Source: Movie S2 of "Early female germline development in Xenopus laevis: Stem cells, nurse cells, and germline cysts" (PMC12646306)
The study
The authors use single-cell RNA sequencing, fixed-tissue staining, electron microscopy and live imaging of juvenile frog ovaries to describe how female germ cells develop. Germ cells divide with incomplete cytokinesis, so sister cells (cystocytes) stay joined by intercellular bridges in groups called cysts.

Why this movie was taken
It is part of the description of dividing cysts. It shows a piece of ovary stained with Hoechst, a DNA dye, so grey-white signal is nuclei and chromosomes; cell membranes, bridges and cytoplasm are not labelled. No genetic modification or drug treatment is mentioned for this movie. There is one panel, a 3D view inside a bounding box with grid lines. The white arrow and the text at the bottom were added by the authors; the arrow points to cells of interest. The paper describes live imaging of dissected, Hoechst-stained ovaries, and this is probably such a time-lapse, but the caption does not say so. Frame interval, duration and scale are not given.

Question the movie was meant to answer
How does the cell cycle state of the different cells within one cyst compare?

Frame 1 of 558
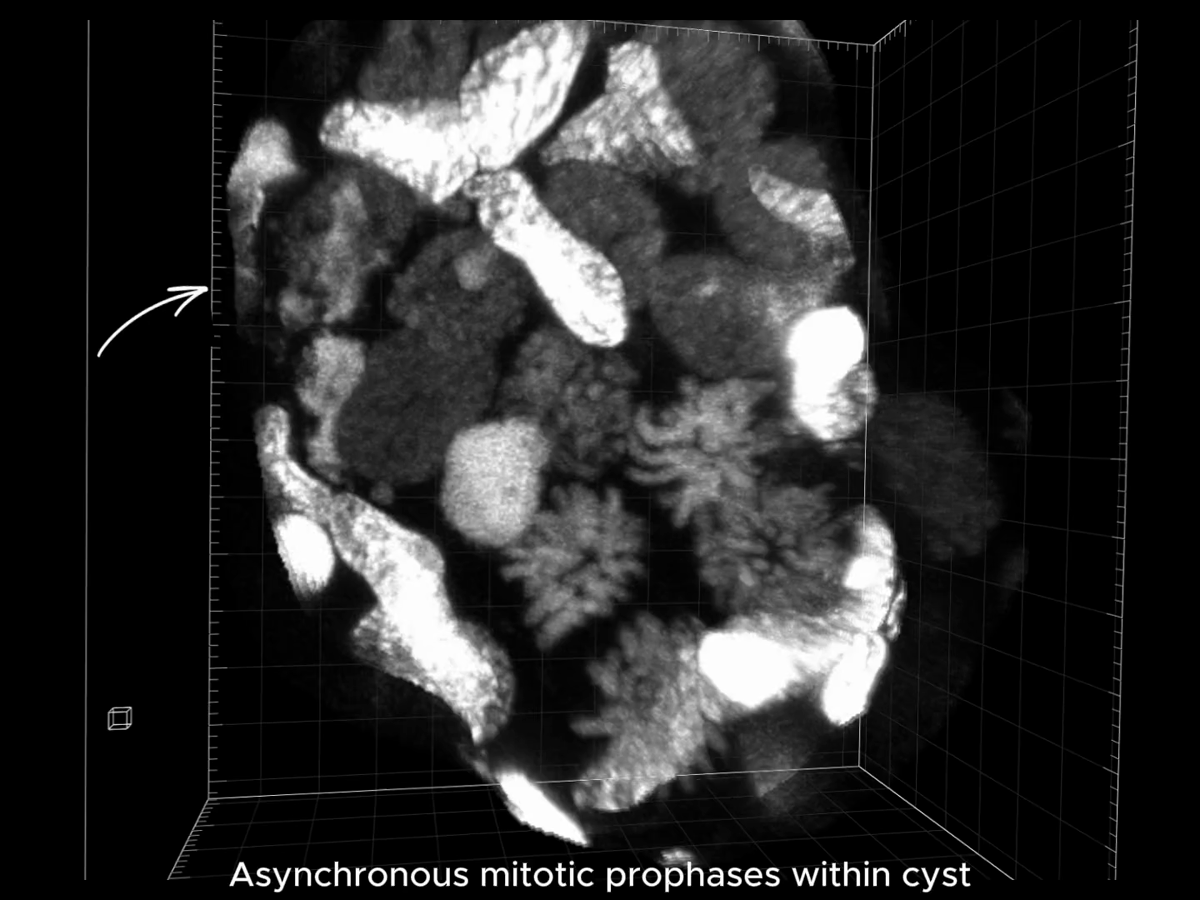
This piece of juvenile frog ovary holds germ cells wrapped by somatic cells. The somatic cells probably own the bright, compact, elongated nuclei wedged around the germ cells, whose larger, rounded or lobed nuclei stain faintly because their DNA is spread through a bigger volume. Germ cells multiply by mitosis with incomplete cytokinesis, so sisters stay joined by bridges. Shared cytoplasm could let regulators such as cyclin–Cdk1 spread and bring sisters into mitosis together, as described for mouse cysts (PMC12978699). The test here is how closely their chromosome states match.

At this moment a cluster of neighbouring germ cells is in early mitosis, but not all at the same step. At least four have condensed their chromosomes into separate thick arms, several splaying outward in a rosette, as expected in late prophase or prometaphase; without envelope or spindle labels I can't separate those stages. Beside them, one nucleus is clumpy and granular, with few resolved arms, so it is probably at an earlier step of condensation. Farther along, two germ nuclei by the authors' arrow are only finely granular or mottled, with no arms, as in late interphase or the first stirrings of prophase. The smoothest germ nuclei look like interphase and may belong to other cysts. Hoechst does not show bridges, so cyst membership rests on proximity and the authors' label. A single frame shows different states but not their order.

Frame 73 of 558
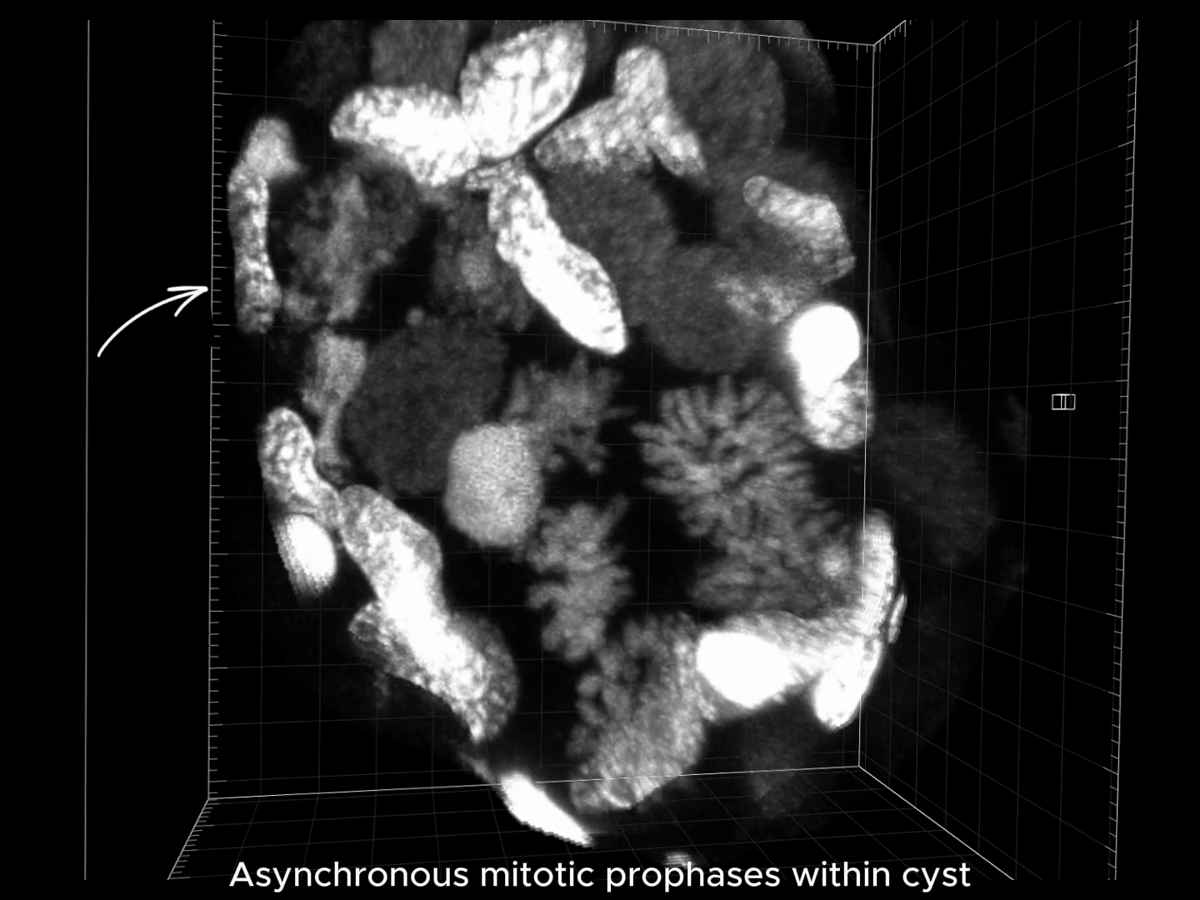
The lagging germ cell moves on into mitosis and catches up with its neighbours. Its nucleus stays granular and rounded for about the first third of the interval, then within two or three recorded time points (each is held for six frames) it draws in and its chromosomes resolve into separate thick arms with ragged free ends. That step probably reflects nuclear envelope breakdown, driven by Cdk1 and letting spindle microtubules reach the chromosomes, though neither envelope nor spindle is labelled.

A further germ cell, by the elongated somatic nucleus near the authors' arrow, starts down the same path later. Its finely granular, round nucleus becomes indented and lumpy, pinches off a small round DNA piece and shows stripe-like strands by about frame 61. Its neighbour nearest the arrow stays mottled but begins to show curved threads. Entry is therefore staggered from cell to cell.

The cells ahead keep condensed chromosomes, and none visibly separates sister chromatids. The largest set changes from a narrow, band-like profile to a broad rosette with arms pointing outward, as if a prometaphase chromosome ring or forming plate were turning with its spindle. Waiting there while kinetochores attach could let late sisters catch up. The smoothest germ nucleus, between the two groups, does not condense, and the somatic nuclei largely hold their places.

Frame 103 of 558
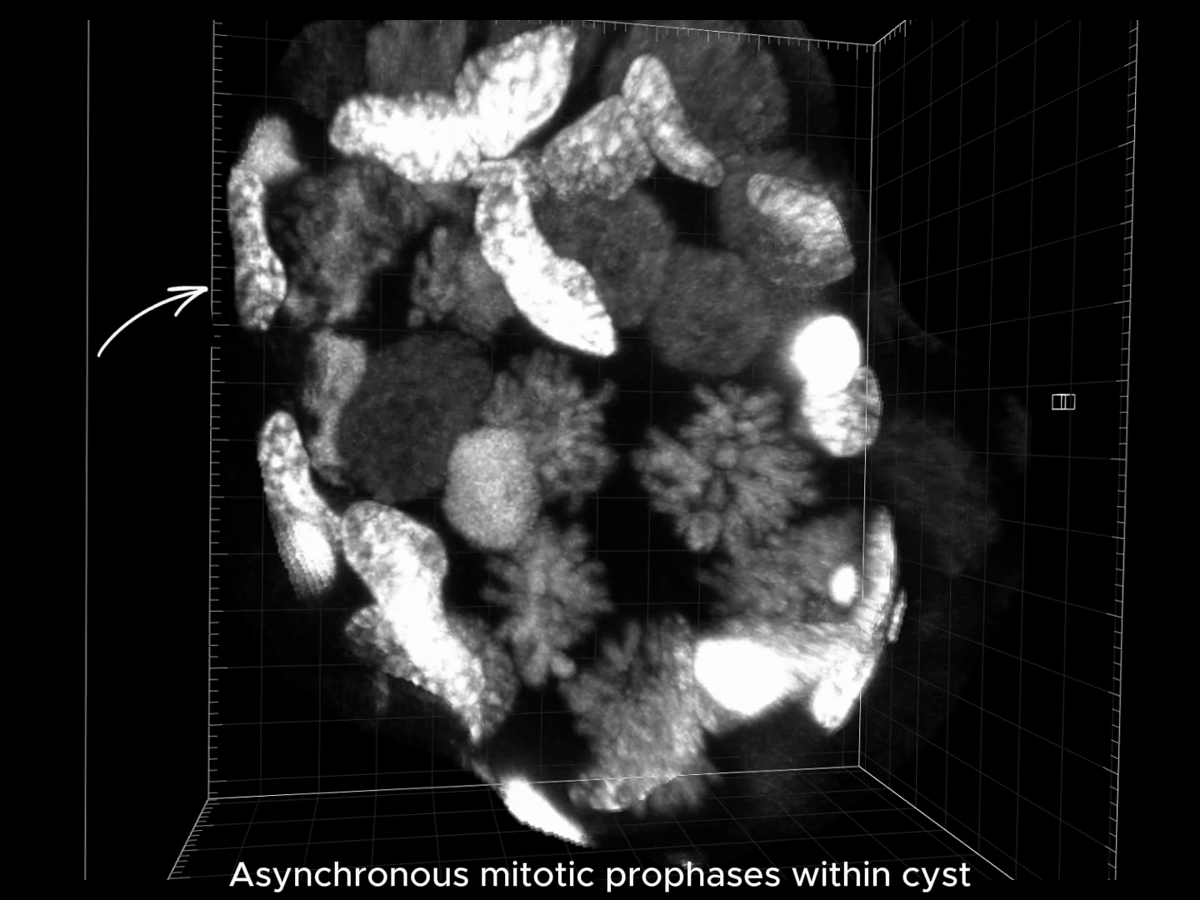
The mitotic sisters are probably in prometaphase, gathering chromosomes onto their spindles. The largest set changes from an elongated spread into a rounder rosette, its arms radiating from a common centre, and by the end it looks more distinct from the set next to it. In other animal cells, microtubules hold centromeres near the spindle while chromosome arms are pushed outward, giving such a ring when seen end-on; that fits here, although turning could also alter the outline. The two smaller sets beside the compact round nucleus also broaden and shift their arms. No set separates into two daughter groups, so none has visibly entered anaphase.

Near the authors' arrow, the germ nucleus beside the elongated somatic nucleus goes from a lumpy haze to coarse, separate chromosome pieces with gaps between them, so another cell is now entering mitosis behind the main group. It is partly hidden, but the smooth germ nucleus touching it keeps an even texture, so a change of focus alone is a poor explanation. The neighbour nearest the arrow gains threads but no clear arms yet. If these cells share the cyst, the stagger runs across it, with the arrow side latest.

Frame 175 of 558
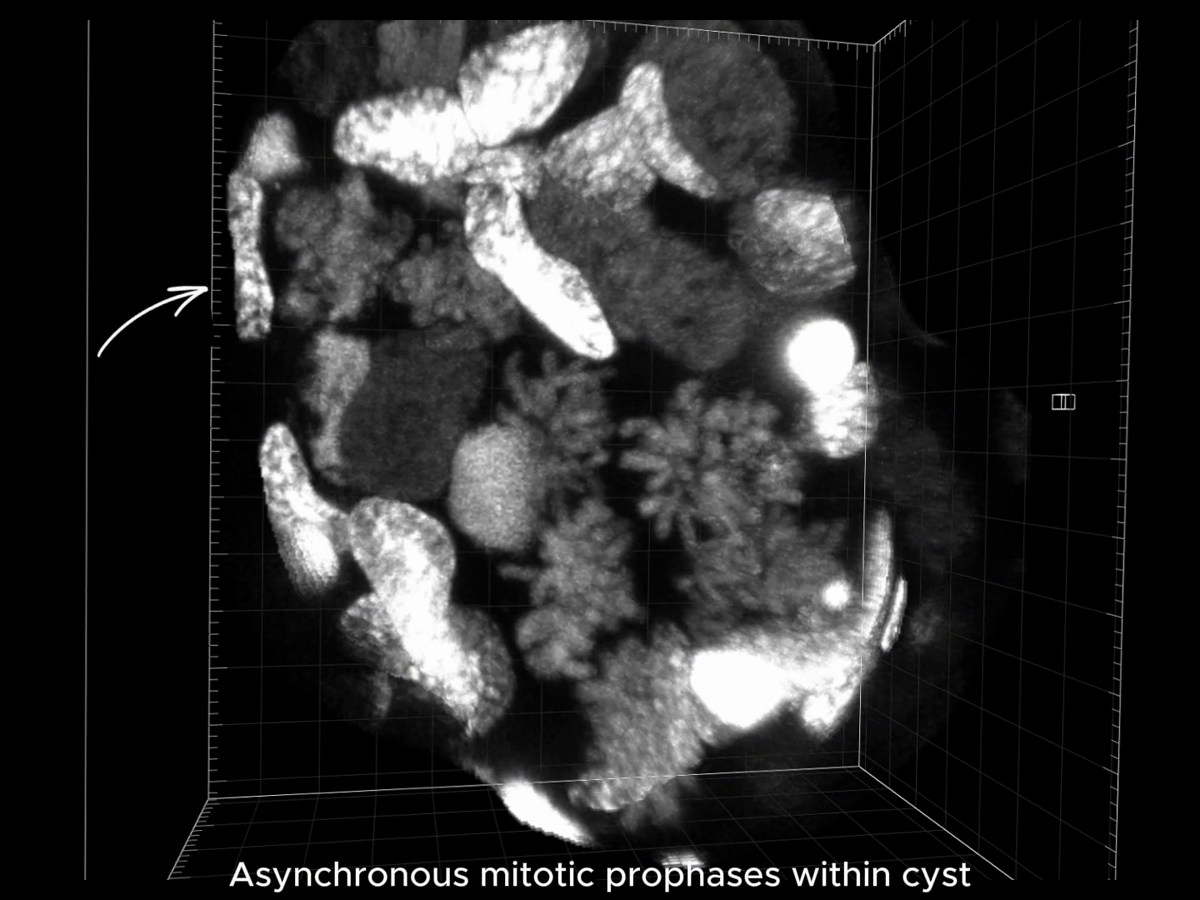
Mitosis now clearly includes the two germ cells by the authors' arrow. The one beside the elongated somatic nucleus opens into a rosette of short, thick arms early in the interval, and its neighbour follows a few recorded steps later: its mottled nucleus brightens, and long, straight chromosome arms stand out from it by about frame 133, some crossing the narrow gap between the two by frames 151–157. These are the last of the visible entries, after the main group and after its own laggard, so neighbouring cells have started mitosis one after another. The smooth germ nucleus lying between the groups stays uncondensed and may belong to another cyst.

The earlier sets are still held before anaphase, and their chromosomes keep moving. The set below the compact round nucleus opens from a narrow band into a broad rosette by mid-interval, then narrows again with single arms jutting out. Such a reversal suggests a prometaphase ring or loose plate tilting with its spindle, seen now face-on, now nearly edge-on. The largest set stays a rosette whose arms look more separate by the end. No set splits in two. Unattached kinetochores probably keep the spindle checkpoint active, blocking cohesin cleavage; this pause would let staggered entries converge, though Hoechst cannot test that.

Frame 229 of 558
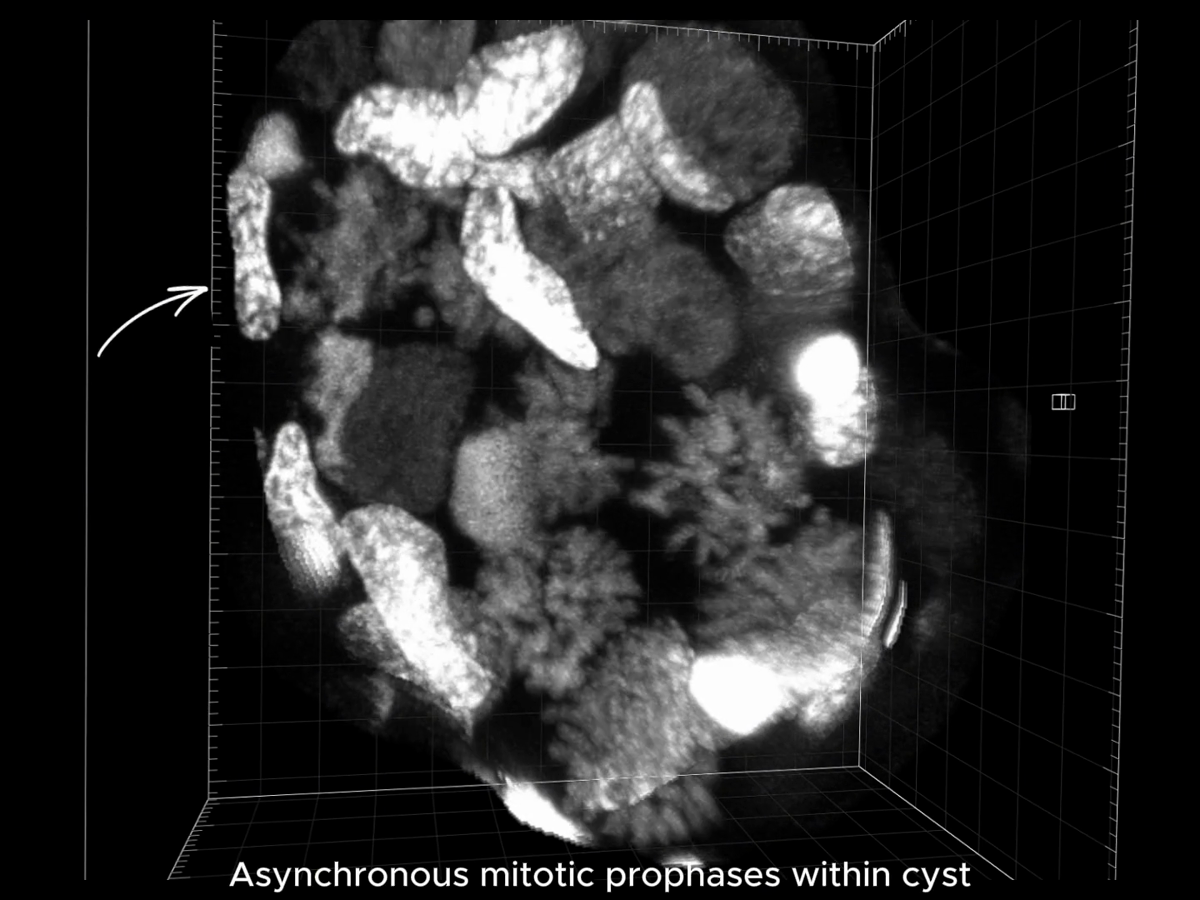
The mitotic sisters are still held before anaphase: their chromosomes keep rearranging, but no set separates into two daughter groups. The set below the compact round nucleus rounds up from its narrow profile early in the interval and stays broad, ending as arms radiating around a darker centre. That fits a prometaphase ring with arms pushed outward, seen nearly end-on, though spindle and kinetochores are unlabelled. The set beside that nucleus fans out, then looks more compact and less resolved at the end, probably because it turned or shifted in depth.

The two late entrants by the authors' arrow stay condensed. The one beside the elongated somatic nucleus shows looped and finger-like arms and, at the end, a small round DNA piece lying apart from the rest, perhaps a chromosome not yet gathered in. Its neighbour spreads into a ragged mass of arms. The early and late cells now look alike, so a stagger that was plain at entry is hidden once all wait at the same stage. The smooth germ nucleus between the groups stays uncondensed.

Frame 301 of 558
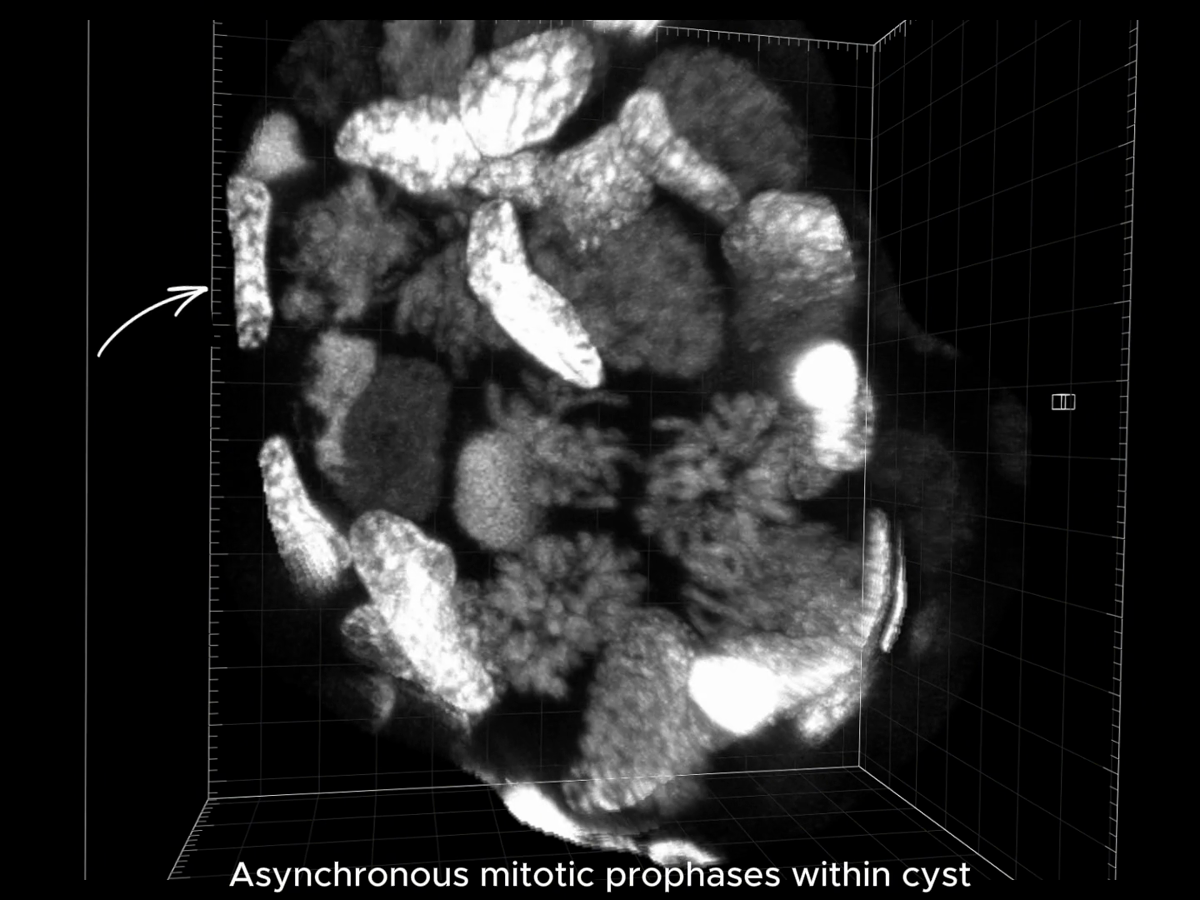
The mitotic sisters remain before anaphase, with chromosomes that stay condensed but mobile, and some briefly leave their sets. Early in the interval the set beside the compact round nucleus parts into an upper and a lower clump, and two small, bright chromosome pieces lie in the gap between it and the largest set. Within one or two recorded steps the pieces are gone from the gap, and soon the clumps run together again. True anaphase would not reverse, so these are more likely chromosomes straying during prometaphase and being recovered, though some may have moved out of view. The set then throws out long fingers by mid-interval, clumps and fans out sideways, as if microtubules, and probably chromokinesins, were pushing arms about while kinetochores seek attachment. At the end its arms face those of the largest set, resembling anaphase, but these sets were already separate. The set below keeps its radial rosette.

The arrowed pair stays mitotic: one keeps coarse arms beside the elongated somatic nucleus, and the other gains curved, thread-like edges. Across from them, the lobed germ nucleus becomes one broader profile with faint streaks. It resolves no chromosomes, so it is probably still interphase, changing shape or turning.

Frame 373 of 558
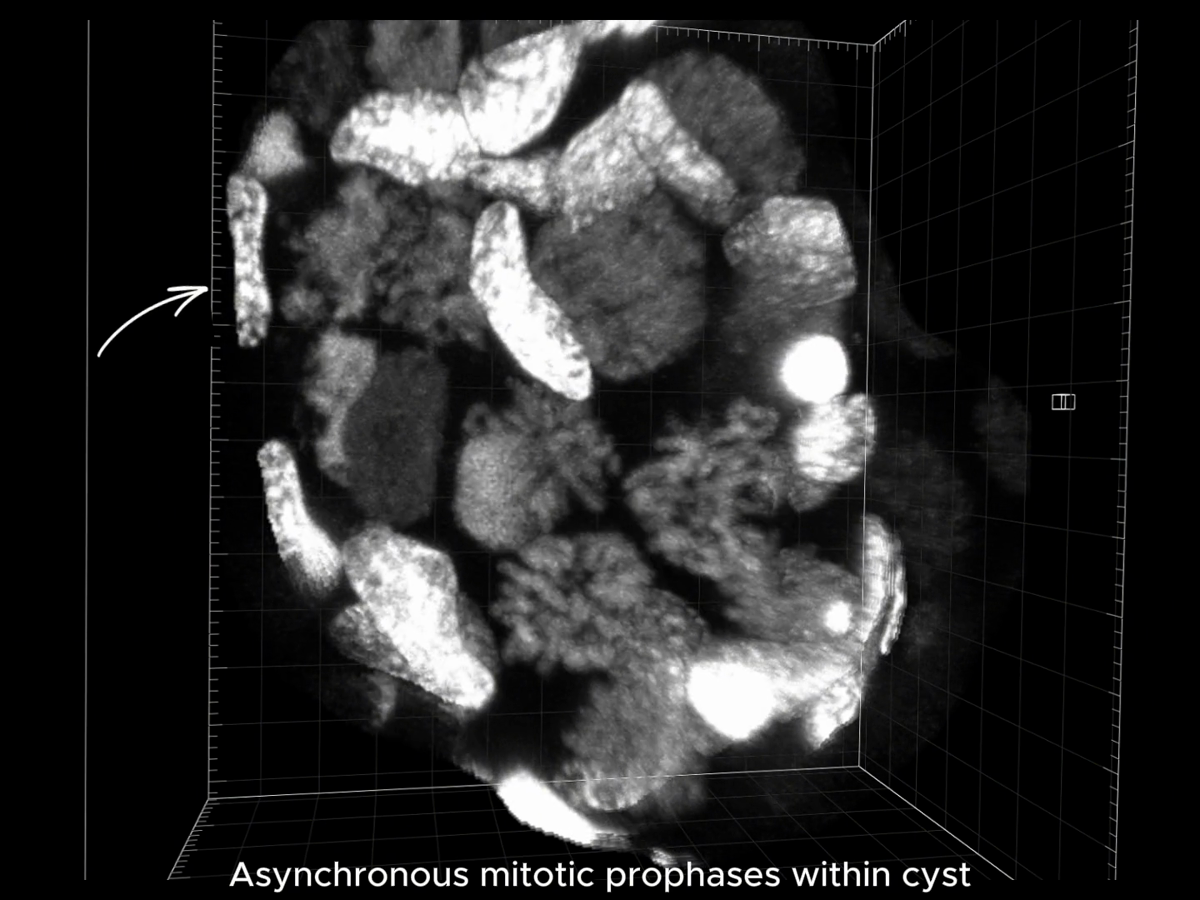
The mitotic sisters are still held before anaphase, their chromosomes moving back and forth without parting. The largest set and the one beside the compact round nucleus reach long, wavy arms toward each other early on, almost touching, then draw back into separate clusters. Anaphase would not reverse like this, which supports reading them as two cells in prometaphase, with arms probably swept by microtubules as kinetochores gain and lose attachments. The set below narrows late in the interval to a short, dense band, then within a few recorded steps broadens again into thick, well-resolved arms; so quick a reversal is best explained by a plate-like set turning edge-on and back.

The arrowed pair behaves in the same way. The partly hidden set shows streaky, parallel arms, then coarse, twisted pieces, some reaching into the gap toward its ragged neighbour. Both have stayed condensed since they entered mitosis, so the late cells have joined the same pause as the early ones. The broad germ nucleus across from them rounds up but resolves no arms, so there is no sign that it is entering prophase.

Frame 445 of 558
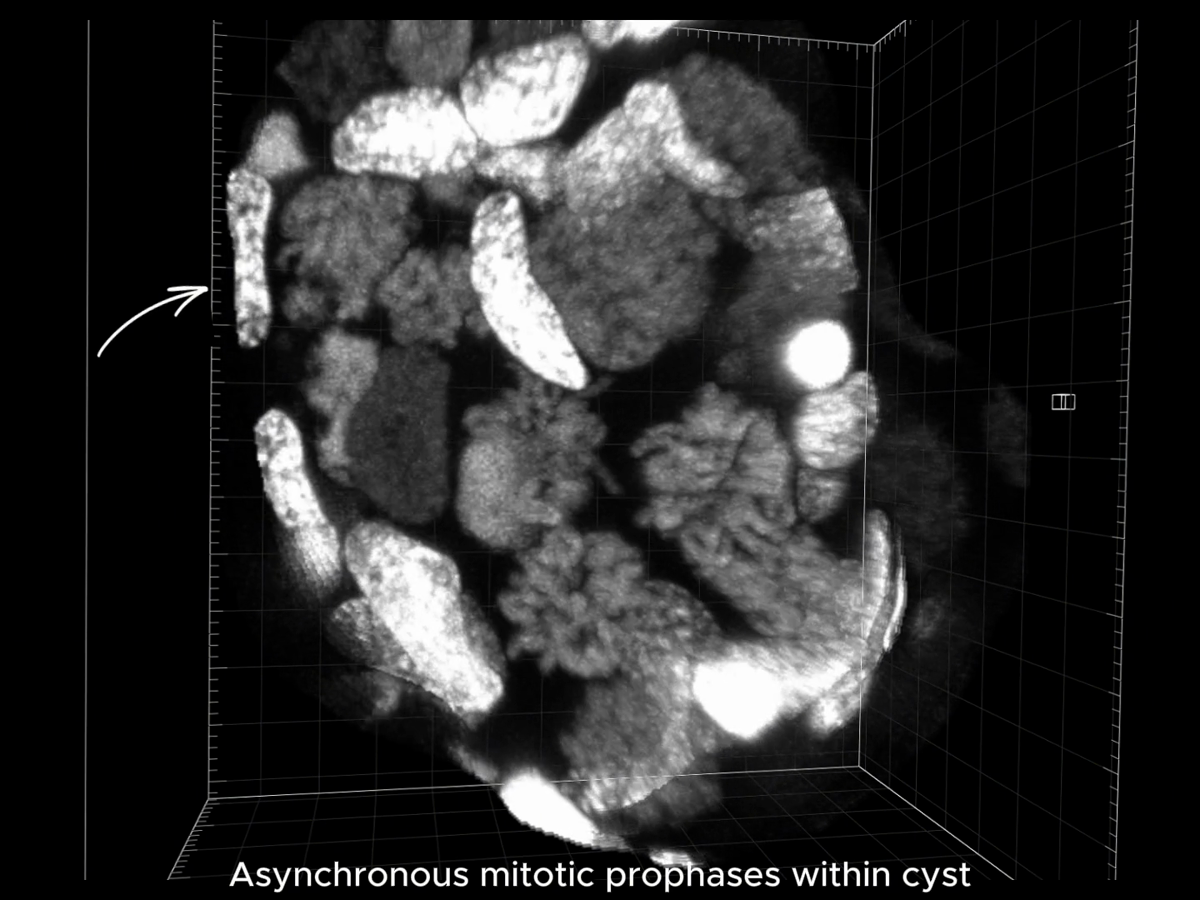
The two late-entering germ cells by the authors' arrow gather their chromosomes. The partly hidden set draws its scattered pieces together and clears a gap from its neighbour, throws out fingers with a small piece lying apart, then pulls in to a small rosette of short, thick arms. The ragged neighbour fills out into a scalloped disc with arms running outward. Microtubules are probably capturing and gathering chromosomes here, as in prometaphase, though turning of either set could add to the change.

The earlier sets keep shifting their arms, and none splits in two. The set below the compact round nucleus holds a broad ring of stubby arms around a dark centre, while the set beside that nucleus draws in except for a long arm pointing at the largest set. Near the end a dark cleft crosses the largest set, but its two sides do not move apart. A wait before anaphase still fits for early and late cells alike.

The large germ nucleus behind the elongated somatic nucleus looks a little coarser, with a bumpy edge. The smooth, dim nucleus below the arrowed pair coarsens by a similar amount, so this is weak evidence for prophase.

